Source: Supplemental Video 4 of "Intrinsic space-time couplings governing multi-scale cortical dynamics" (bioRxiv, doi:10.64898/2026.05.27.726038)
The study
The authors built a wide-field microscope that images the whole dorsal cortex of head-fixed mice through the intact skull, and use it to map fast electrical activity at rest and under drugs, optogenetic stimulation and sensory input.

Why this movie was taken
It is part of the drug experiments. Excitatory (CaMKIIα) neurons co-express ASAP7y (voltage) and srGECO (calcium), recorded simultaneously on two cameras. Columns show the same mouse after saline, ketamine (90 mg/kg), diazepam (2 mg/kg) or LSD (0.3 mg/kg), given subcutaneously at doses chosen to maintain consciousness; different drugs were given in separate sessions. Top row: voltage as -Δf/f, -5 to 5% (ASAP7y dims on depolarisation, so the sign is flipped; red is more depolarised, blue more hyperpolarised). Bottom row: calcium, -3 to 3% (red is higher; the caption says Δf/f although the printed label says -Δf/f). Recorded at 133 frames per second and labelled as 1x speed. No clock, scale bar or orientation label.

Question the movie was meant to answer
What do voltage and calcium activity across the dorsal cortex look like over space and time in each drug condition, compared with saline?

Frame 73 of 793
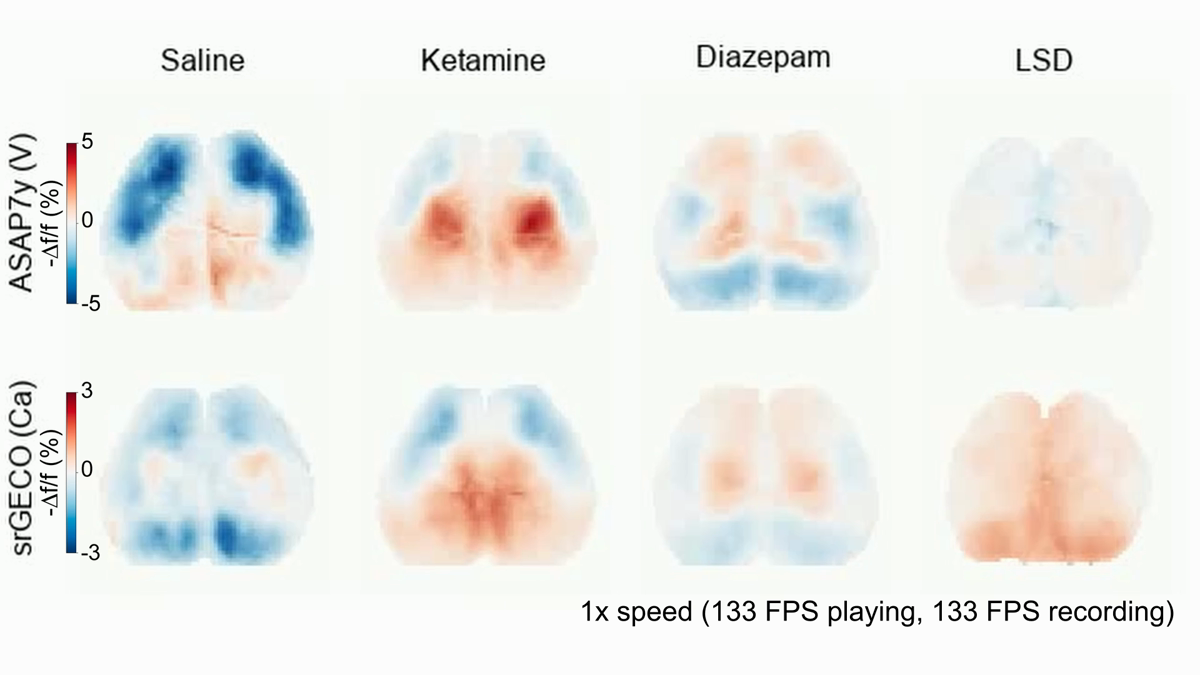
The dorsal cortex is a sheet of linked areas: motor in front, somatosensory in the middle and to the side, visual at the back, retrosplenial along the midline. Its excitatory neurons are driven by thalamus, neighbouring areas and the opposite hemisphere through the callosum, and restrained by local inhibition. ASAP7y reports their pooled membrane voltage, much of it subthreshold, while srGECO follows the slower calcium entry that comes largely with spiking. The drugs perturb different controls: ketamine blocks NMDA receptors, diazepam strengthens GABA-A inhibition, and LSD acts mainly through 5-HT2A receptors.

At this instant, activity is largely mirrored across the hemispheres, as expected of coupled areas. Taking the narrow end as frontal, after saline the frontal and lateral cortex is strongly hyperpolarised. The slight posterior depolarisation carries vessel-like lines and low calcium; both mean dimmer raw fluorescence, so movement or blood absorption may contribute there. After ketamine, paired, probably somatosensory patches depolarise, with raised calcium extending toward the midline, where vessel-like lines suggest some blood-volume contamination. After diazepam, posterior, probably visual, cortex is hyperpolarised with low calcium. After LSD, voltage is near baseline while calcium is broadly raised, most at the back. One moment of ongoing activity cannot separate drug effects from spontaneous fluctuation.

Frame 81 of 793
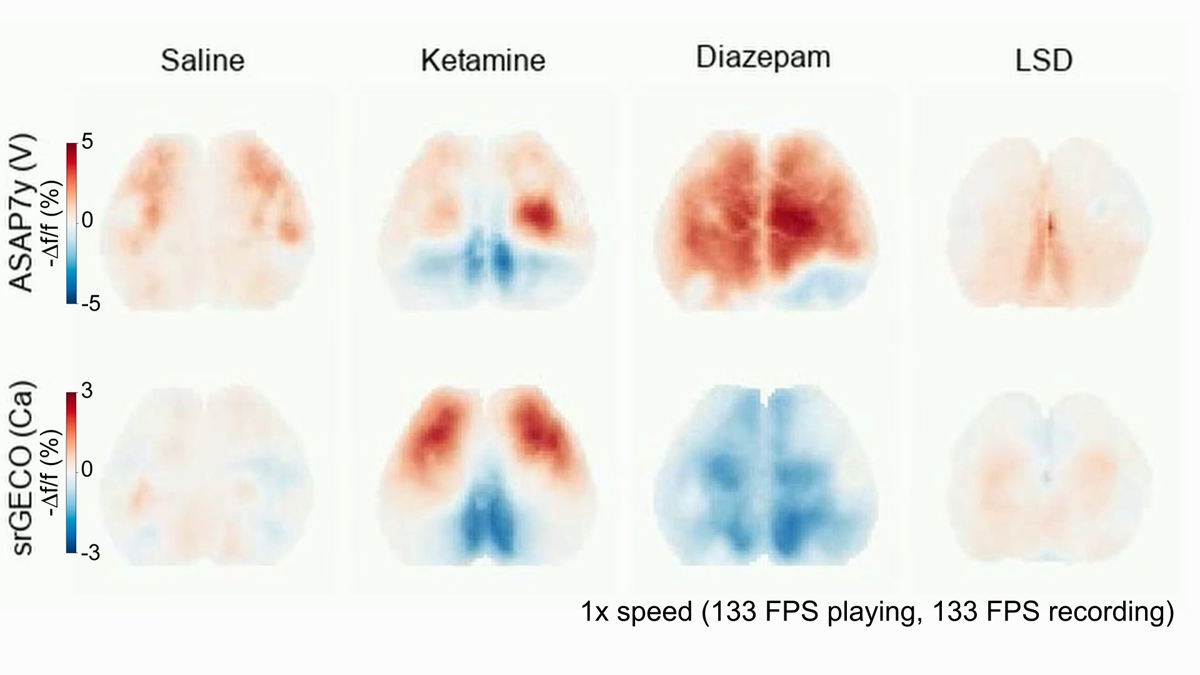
After diazepam, excitatory neurons across most of the cortex swing together from near baseline into hyperpolarisation past the scale, then rebound to depolarisation, all within about 0.3 s (displayed frames are about 42 ms apart), while one posterior, probably visual, area in one hemisphere stays slightly hyperpolarised. Calcium is lowest as voltage begins to recover and still low on the rebound, as expected if calcium lags voltage. This resembles a down-to-up transition. Strengthened GABA-A inhibition may deepen it, but such synchrony is not an obvious effect of the drug: in sleeping mice, diazepam shortened silent periods and desynchronised cortical neurons (PMC8363939). A movement or arousal shift could contribute.

After ketamine, depolarisation passes from the somatosensory patches to frontolateral cortex, then returns to the patches, more strongly in one hemisphere. Frontal calcium peaks after the frontal voltage has subsided, again a lag. Retrosplenial voltage and calcium fall together; other work reports a 1–3 Hz posteromedial rhythm under ketamine (PMC8686110), but one swing cannot establish one.

After saline, frontal hyperpolarisation gives way to weak depolarisation and posterior calcium recovers. After LSD, calcium subsides and voltage changes little beyond a midline shift, possibly vascular.

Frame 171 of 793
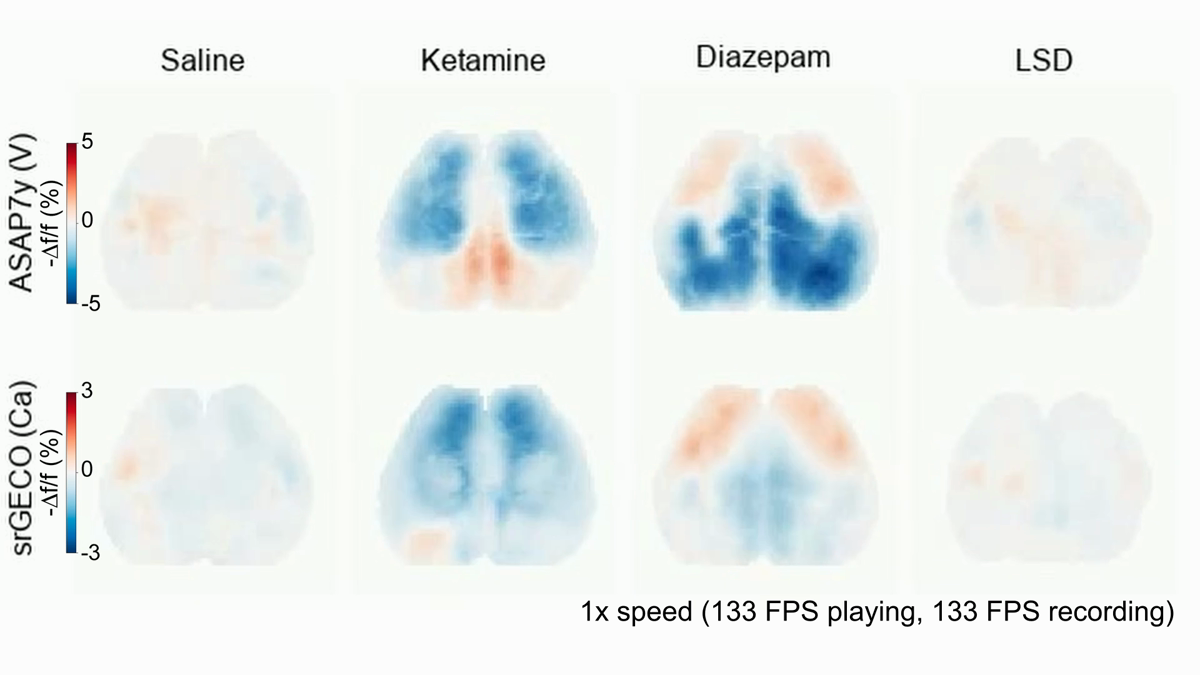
After LSD, visual and retrosplenial neurons break into a brief rhythm, the largest LSD event so far. Posterior voltage swings between about -2.5 and +2.7% roughly every 0.25 s for three cycles, with weaker calcium following about 0.1 s later. Similar 5-Hz bouts occur spontaneously in these areas in awake mice and increase with other 5-HT2A agonists (PMC12894671), so a drug effect is plausible but not shown.

After ketamine, retrosplenial cortex hyperpolarises about every 0.65 s and largely takes turns with bouts of strong frontal depolarisation, though both sometimes depolarise together. Retrosplenial calcium follows its voltage by about 0.1 s, so the final depolarisation has not yet raised it. NMDA block may be releasing recurrent excitation by weakening interneuron drive, but that is a guess.

After diazepam, one trough takes posteromedial cortex, the next frontolateral cortex while posterior cortex depolarises, two then engulf most of both hemispheres about 0.8 s apart, and the last is posterior. Down states thus vary in extent. Posterior calcium is lowest just as voltage recovers, fitting a lag.

After saline, frontal and sensorimotor cortex drops into brief deep troughs, two of them about 0.2 s apart with a strong rebound between, sparing lateral, probably somatosensory, patches, where calcium rises. Troughs therefore need no drug.

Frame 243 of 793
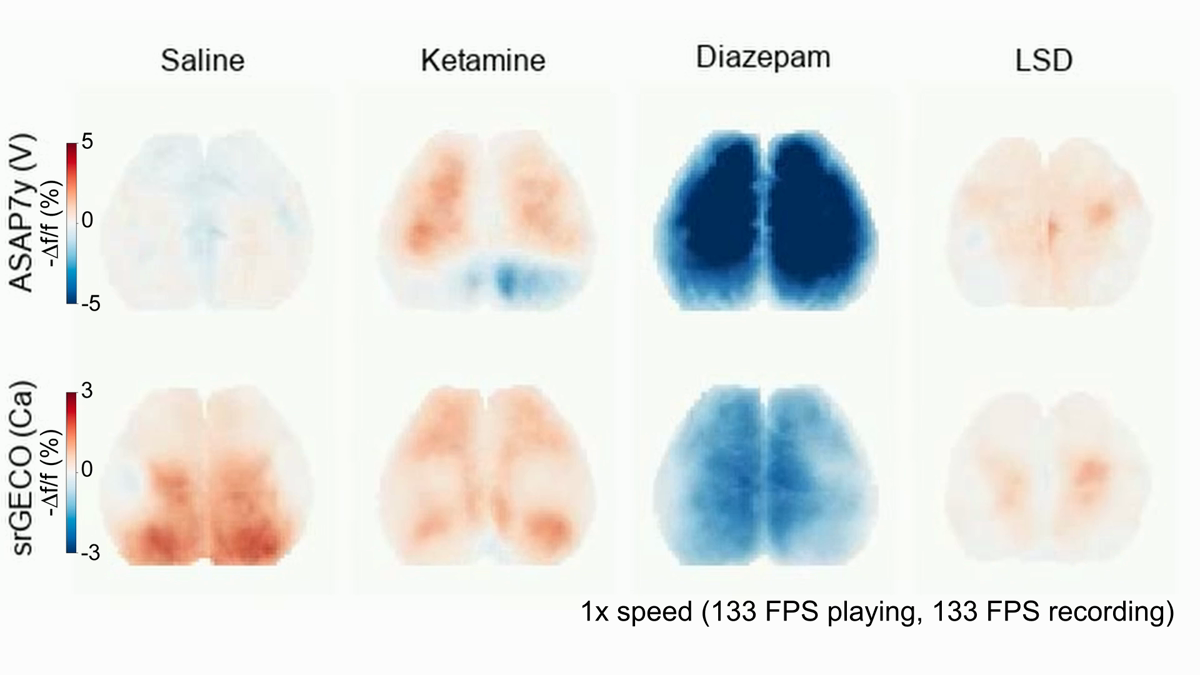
After diazepam, excitatory neurons pass through shifting regional troughs before one takes almost the whole dorsal cortex. A posterior trough hands over to a frontolateral one within about 0.2 s. Paired central, probably sensorimotor, foci later plunge past the scale, and hyperpolarisation widens from them into medial and posterior cortex within another 0.2 s; posterior calcium then surges on the rebound. Further frontolateral and central troughs stay local. Finally a broadly depolarised sheet collapses within about 0.2 s, with calcium following. Strengthened GABA-A inhibition and a shared withdrawal of excitation are both plausible causes.

After ketamine, frontal cortex flips repeatedly between hyperpolarised and strongly depolarised. In one cycle, depolarisation begins posteromedially, where calcium becomes strikingly high, and moves to frontolateral cortex over about 0.25 s, as retrosplenial cortex reverses. Frontal cortex ends depolarised against hyperpolarised posterior cortex, the reverse of the start, but shared polarity at times keeps the alternation loose.

After saline, lateral calcium spots precede a brief, deep frontolateral trough. Raised posterior calcium then accompanies a weak, vessel-like apparent hyperpolarisation; both mean brighter raw fluorescence, suggesting movement or blood absorption. After LSD, midline vessels dim and then brighten in both raw signals, again contamination; paired calcium patches remain at the end, one with a matching depolarised patch.

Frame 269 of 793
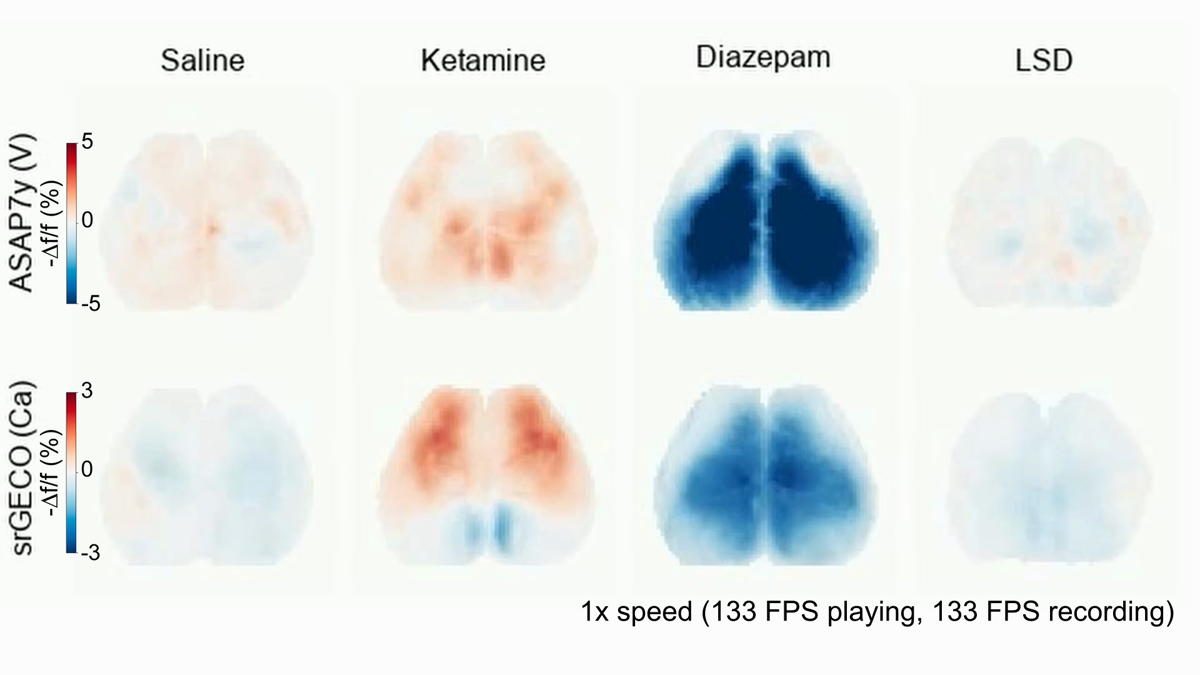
After diazepam, excitatory neurons leave the down state in stages and re-enter it area by area. Central and lateral cortex depolarises first, while frontal and posterior cortex is still hyperpolarised and calcium is lowest; the rest follows within about 0.1 s. Calcium recovers first in frontal and lateral patches, then broadly, peaking about 0.2 s after the voltage rebound as depolarisation weakens. Hyperpolarisation next seeds paired lateral and retrosplenial spots, takes frontolateral cortex while medial cortex stays depolarised, then plunges through central and posterior cortex as the frontolateral rim returns to baseline. Successive troughs, about 1.1 s apart, suggest a spreading withdrawal of excitation, with enhanced GABA-A inhibition perhaps deepening it.

After ketamine, frontal cortex hyperpolarises, depolarises strongly, reverses and depolarises again, the two bouts about 0.4 s apart. Frontal calcium is still low at the first peak and rises about 0.1 s later, a clear lag. The interval ends with retrosplenial depolarisation while calcium keeps the preceding frontal-high, retrosplenial-low pattern.

After saline, posterior calcium fades within about 0.2 s while the vessel-like voltage pattern flips sign, further favouring movement or blood absorption over neurons. After LSD, posteromedial hyperpolarisation deepens, becomes one-sided, then fades.

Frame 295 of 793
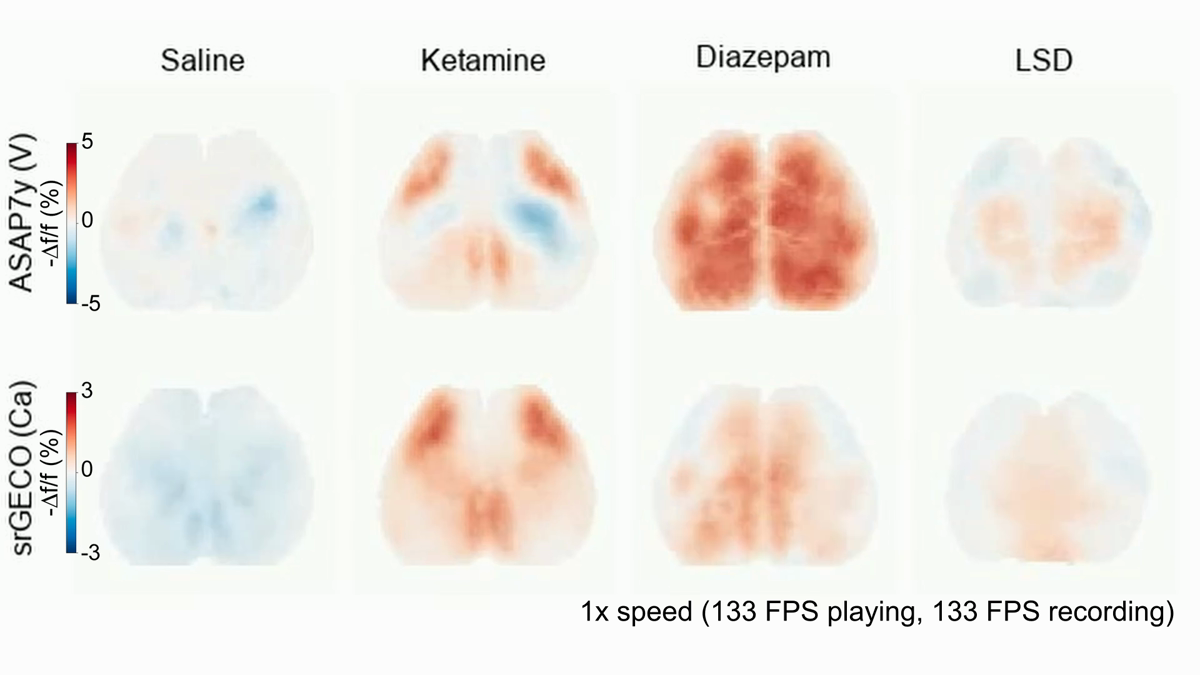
After diazepam, excitatory neurons run a full cycle from one down state to the next in about 0.8 s. Recovery is staggered: frontolateral cortex depolarises first, more in one hemisphere, while medial and posterior neurons stay hyperpolarised and calcium is lowest. The rest follows within about 0.1 s, and low calcium lingers posteromedially before rising broadly over the next 0.2 s. Hyperpolarisation then appears medially and at the back and takes both hemispheres within about 0.1 s. The second exit repeats the order, frontolateral first and posteromedial last, so the network can reuse a recovery sequence.

After ketamine, frontal hyperpolarisation with posterior depolarisation appears twice, about 0.5 s apart, and each time flips to strong frontal depolarisation. Before the first flip, a one-sided, probably somatosensory, patch depolarises; frontolateral cortex on both sides joins within about 0.1 s, and frontal calcium rises after it.

After saline, apparent hyperpolarisation and raised calcium share a vessel-like pattern for about 0.3 s; both mean brighter raw fluorescence, suggesting movement or blood absorption rather than neurons. After LSD, weak paired central depolarisations come and go, with little calcium change.

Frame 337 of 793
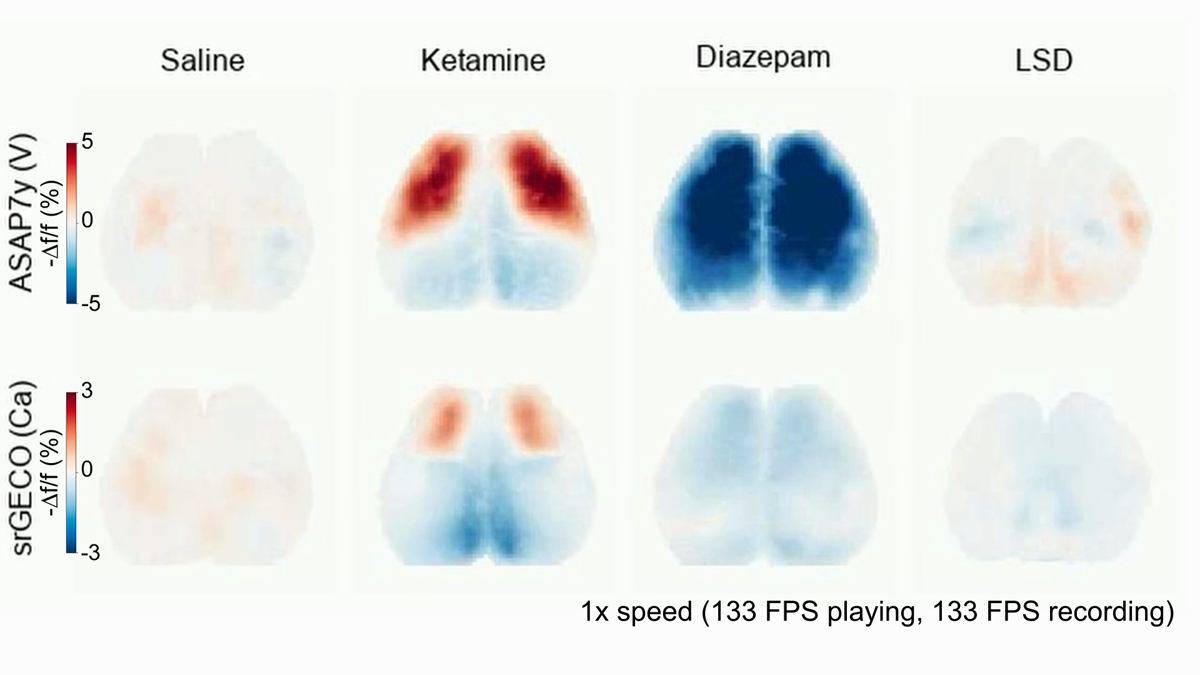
After diazepam, excitatory neurons pass through shifting troughs before falling into a cortex-wide down state. Hyperpolarisation occupies frontolateral cortex, then a one-sided lateral patch, visual cortex, and unequal, probably somatosensory, patches as posterior cortex depolarises; none of these engulfs the sheet, so spread is not obligatory. A medial and posterior trough does widen over most of it within about 0.1 s, then clears first at the front and at paired central spots. Visual calcium is lowest once frontal voltage has recovered and overshoots about 0.2 s later, while one central patch in one hemisphere is still hyperpolarised. The final trough exceeds the scale within about 0.1 s of a weakly depolarised state, so calcium is only beginning to fall.

After ketamine, frontal and retrosplenial neurons hyperpolarise together, then sensorimotor cortex depolarises strongly and activity retreats to the frontolateral rim. After a broad trough, paired central cortex depolarises against hyperpolarised frontal cortex, and frontal and retrosplenial cortex follow about 0.1 s later, with calcium trailing. Frontal neurons hyperpolarise once more before the final frontal burst against posteromedial hyperpolarisation. This central-to-frontal order suggests recruitment, perhaps through recurrent excitation.

After saline and LSD, voltage changes stay small. LSD calcium shifts weakly and broadly up and down, possibly from arousal or blood-volume pulsation.

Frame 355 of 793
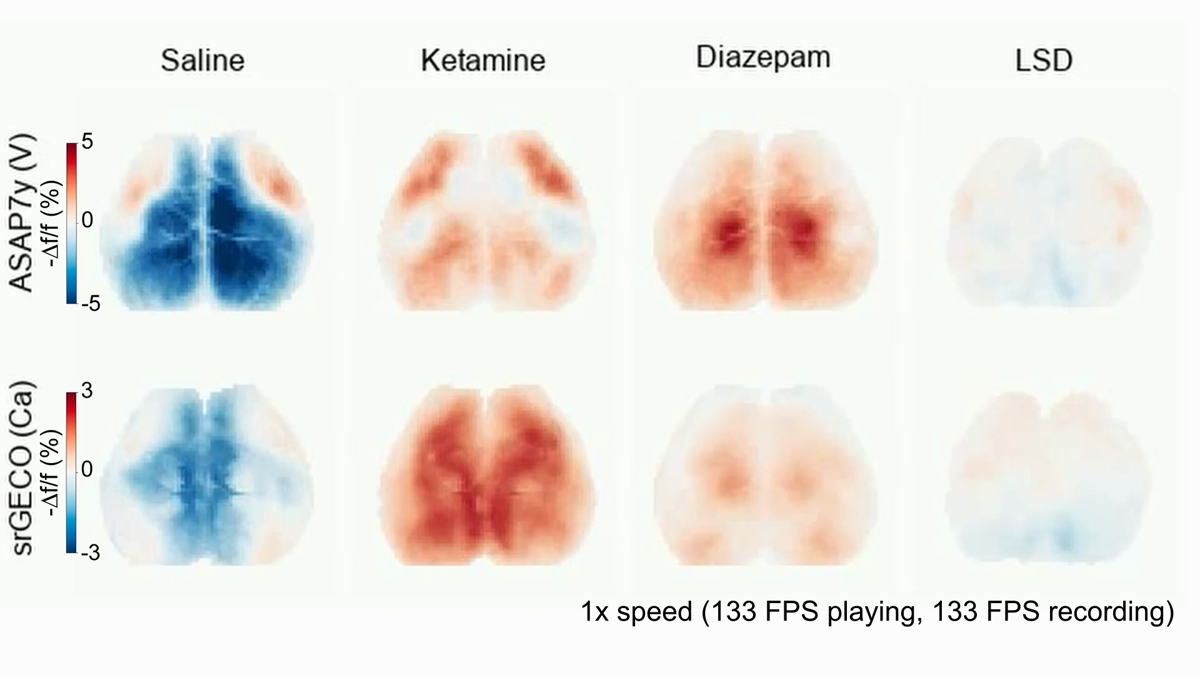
After ketamine, excitatory activity sweeps from posteromedial to frontolateral cortex in about 0.3 s. Frontal depolarisation collapses into broad hyperpolarisation; depolarisation then restarts in posterior and retrosplenial cortex, peaks in sensorimotor cortex and ends most strongly along the frontolateral rim. Calcium retraces this path about 0.1 s later, so the wave probably carries spiking. This suggests frontal and retrosplenial alternation can arise from a travelling wave, perhaps through recurrent excitation.

After diazepam, calcium deepens after voltage has started to rebound, supporting my reading that it was still falling. Depolarisation settles on paired central, probably sensorimotor, foci, breaks into a partial trough, then returns there about 0.4 s after the first time, with calcium rising both times.

After saline, a one-sided sensorimotor trough becomes, within about 0.1 s, a deep bilateral medial and posterior one, sparing frontolateral cortex. Calcium falls too; the opposite raw fluorescence changes favour real hyperpolarisation over shared blood absorption. After LSD, weak broad depolarisation precedes a small calcium rise, and both fade.

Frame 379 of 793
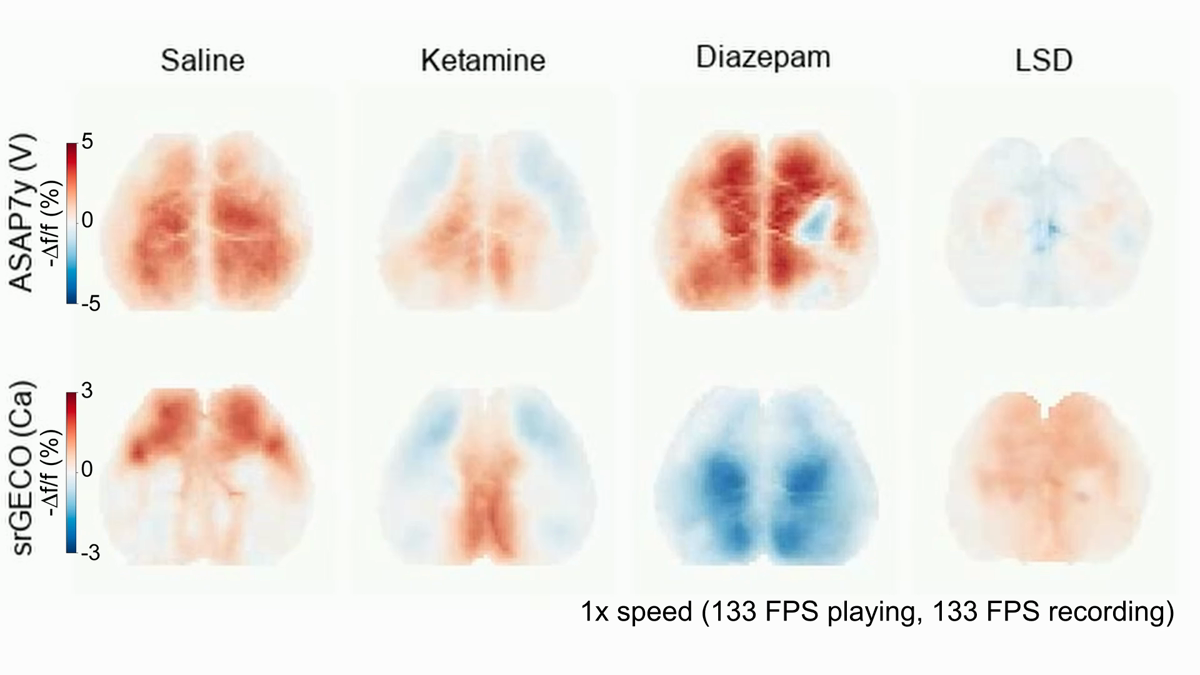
After saline, excitatory neurons run a bout of fast alternation lasting about 1 s. Posterior voltage swings between about -3.5 and +3.5% roughly three times a second. Paired, probably somatosensory, foci and frontolateral cortex swing out of step with it: the foci depolarise inside a ring of hyperpolarised cortex, reverse as posterior cortex depolarises, and lead again before the sheet finally depolarises together. Posterior calcium follows each large swing within about 0.1 s, so these are probably neural. Awake mouse cortex is known to show spontaneous 5-Hz voltage bouts in visual and retrosplenial areas (PMC12894671); this one also involves sensorimotor cortex. Area-by-area alternation thus needs no drug.

After diazepam, two large troughs fall about 0.6 s apart. The second starts in paired central foci and widens across both hemispheres within about 0.2 s; calcium is lowest in those foci during the rebound, supporting seeding plus lag. A one-sided hyperpolarised patch remains, at the same central site that lagged before, so this area probably recovers late.

After ketamine, one depolarisation arises frontally and centrally together, the next posteromedially, so the posterior-first wave is not obligatory.

After LSD, weak lateral hyperpolarisation precedes paired calcium dips, then calcium rises broadly.

